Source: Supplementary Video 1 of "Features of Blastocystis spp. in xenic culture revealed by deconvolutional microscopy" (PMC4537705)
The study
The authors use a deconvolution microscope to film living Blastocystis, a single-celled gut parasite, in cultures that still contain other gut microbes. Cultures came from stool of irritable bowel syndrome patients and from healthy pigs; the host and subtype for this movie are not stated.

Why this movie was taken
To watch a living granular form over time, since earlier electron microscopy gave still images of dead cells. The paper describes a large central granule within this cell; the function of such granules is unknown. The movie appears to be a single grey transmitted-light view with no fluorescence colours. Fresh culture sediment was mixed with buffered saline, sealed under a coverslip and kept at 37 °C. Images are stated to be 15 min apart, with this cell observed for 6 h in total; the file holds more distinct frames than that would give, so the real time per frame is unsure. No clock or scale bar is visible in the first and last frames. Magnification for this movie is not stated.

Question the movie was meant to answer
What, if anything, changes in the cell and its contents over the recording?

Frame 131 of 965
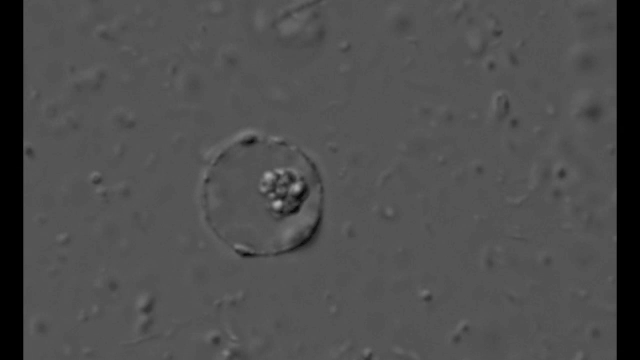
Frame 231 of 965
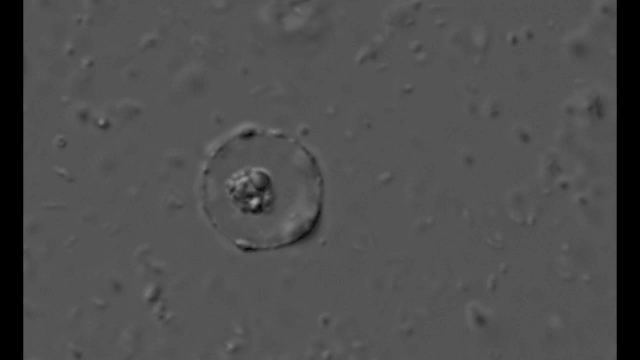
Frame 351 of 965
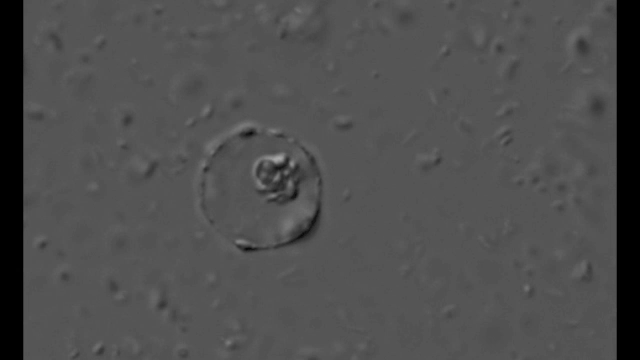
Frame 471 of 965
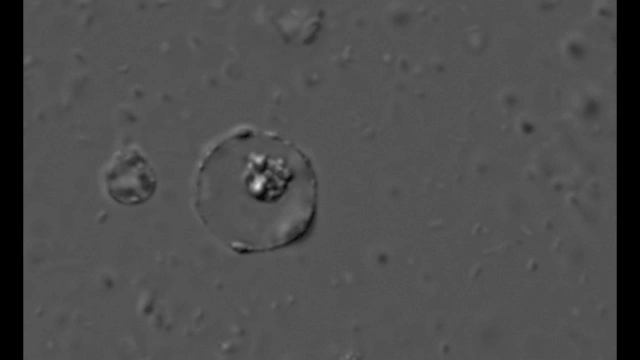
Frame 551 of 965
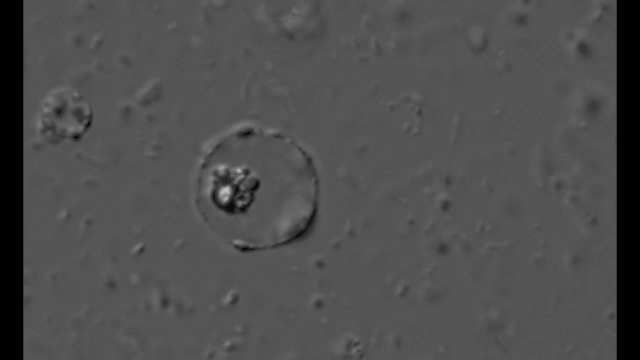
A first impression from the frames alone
The granule cluster coarsens: a few granules enlarge and one dominant sphere emerges without net growth of the cluster. Seen: only small granules show at frames 17-110, several larger bright ones at 131, a smooth body about a sixth of the cell's width at 231-351, and a sphere about a fifth of its width at 494, 567, 617 and 906. Fine granules remain sharp and the cluster's overall size stays similar. Inference: material is being redistributed within the cluster by fusion, ripening or transfer. By simple geometry, a sphere about twice as wide as the largest early granules holds about eight times the volume, so merging a handful of granules would suffice without uptake from the vacuole. The sphere looks no larger at 906 than at 567, so coarsening may have slowed or stopped while many fine granules remained, which could mean two granule materials or a barrier to fusion.

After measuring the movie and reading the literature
One granule comes to dominate a Blastocystis cluster
In the one living Blastocystis cell filmed this way, a tumbling clump of fine granules comes to carry one smooth ball about twice as wide as its biggest early granules; the film does not show whether granules merged or the ball took up new material.

Blastocystis granular forms carry granules in a large vacuole whose function is unknown. In this movie the granules of one cell form a loose cluster that tumbles inside a nearly still cell. Does the cluster change, or merely turn?

First, what is missing: this is one cell, no merger was caught in 193 distinct pictures, small granules could not be counted, and nothing was stained. The cause of the change is therefore untested.

The change itself is seen. From about frame 45, once the picture is in focus, the largest granules are about 11-12 px wide, a tenth of the cell. Bodies of 17-18 px appear at 215-235, 19-20 px at 305-515, and 21-24 px from about 619 (read by eye). On the published bar that is roughly 1.1 to 2.2 micrometres (inference). Blob strength rises (rho 0.57) and cluster texture coarsens (rho -0.56), while background texture and cell-rim sharpness show no trend. Focus drift is not the cause.

A large sphere hidden in the early views is very unlikely. From frame 400, 77 of 113 pictures exceed the strongest early signal in 32 pictures, and successive views are uncorrelated. The threshold came from the early pictures themselves, so I attach no p value. A sphere template agrees at a strict threshold (22% of early pictures, 92% of the last 13) but overcalls early clusters at a loose one (67%).

The first reader's mechanism is less secure. Redistribution was inferred from constant cluster size, but adding the entire final sphere from outside would widen the cluster by only 0.8-1.5 px. Measured width goes from 51.7 to 53.2 px, although not steadily. Uptake and redistribution both fit. Two large bodies at 325 and one dominant sphere by 495 hint at fusion. I favour coarsening of liquid, perhaps lipid, droplets (0.5), with added material close behind (0.35). Slowing after about 540 shows only in the upper envelope.

The paper describes only movement of the 'central granule'. Its Fig. 6 matches by eye twelve consecutive pictures at frames 869-925, after the sphere had formed. Its 15-min labels would make the movie 48 h, not the stated 6 h; no rate should be quoted.

Lipid droplets in the Blastocystis vacuole are already known (nearest paper opened; also), and droplet coarsening is ordinary physics (established knowledge). My searches found no live following of it in a Blastocystis cell. The other three movies contain no such cluster. A real, modest, single-cell finding; a lipid dye with rapid z-stacks would decide the mechanism.

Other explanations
1) New material added to one droplet (synthesis or uptake), 0.35. FOR: adding the whole sphere from outside would widen the cluster by only 0.8-1.5 px; the measured rise is about 1.5 px; published lipid accumulation makes it plausible. AGAINST: the rise is not steady across blocks and depends on segmentation. Constant size therefore cannot exclude uptake.
2) Large sphere present but hidden from the start, <0.03. AGAINST: about 68% of later images show the strong signal, views are uncorrelated from image to image, and 32 early images lack it (threshold from the early data).
3) Focus or contrast drift, <0.03 after frame 45. AGAINST: flat controls. It does spoil frames 1-19.
4) Swelling of one vesicle or degeneration of a stressed cell, about 0.1 (may overlap with 1). FOR: the authors note nutrient loss and drying of slides; high granularity and lipid are linked to dying cells. AGAINST: the cell keeps its radius and rim; dilution by swelling should weaken relief, whereas it grows.
5) Ripening by diffusion rather than fusion sits inside "coarsening" and cannot be separated here, about 0.15.

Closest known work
Nearest: PMC10305000 (opened, passages): Blastocystis ST7 accumulates lipid and forms lipid droplets, mainly triglycerides in the central vacuole; same compartment and possibly the same material. Left as new: following one living cell while one granule of its cluster enlarges and dominates. PMC4537705 (source; opened): same cell, movement only. PMC4222385 (opened, passages): Sudan Black droplets in the central vacuole of ostrich isolates; stained stills. PMC4966910 (opened, parts): granular forms in drug-treated cultures compared across time points by lipid and DNA stains; not growth of one granule in a live cell. PMC4664278 (opened, passages): granularity as a continuum in viable and non-viable cells; flow images. PMC8626487 (abstract only): coalescing starch granule initials in Arabidopsis, an analogy. Yoshikawa 1995 and Dunn 1989 were not read.

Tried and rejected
Raw cluster segmentation took in the rim bulge and was replaced. LoG scale as a diameter jumped occasionally to the largest scale. Sphere-template matching discriminates poorly at NCC 0.65-0.70 because early clusters resemble spheres. Dating a plateau with a median fit failed. Counting small granules was not attempted because they overlap in DIC; the loss of small granules that fusion or ripening predicts is untested. The nominal p of 1e-16 against a hidden sphere was dropped because its threshold came from the same early images. Physical rates were dropped because the time base is contradictory.

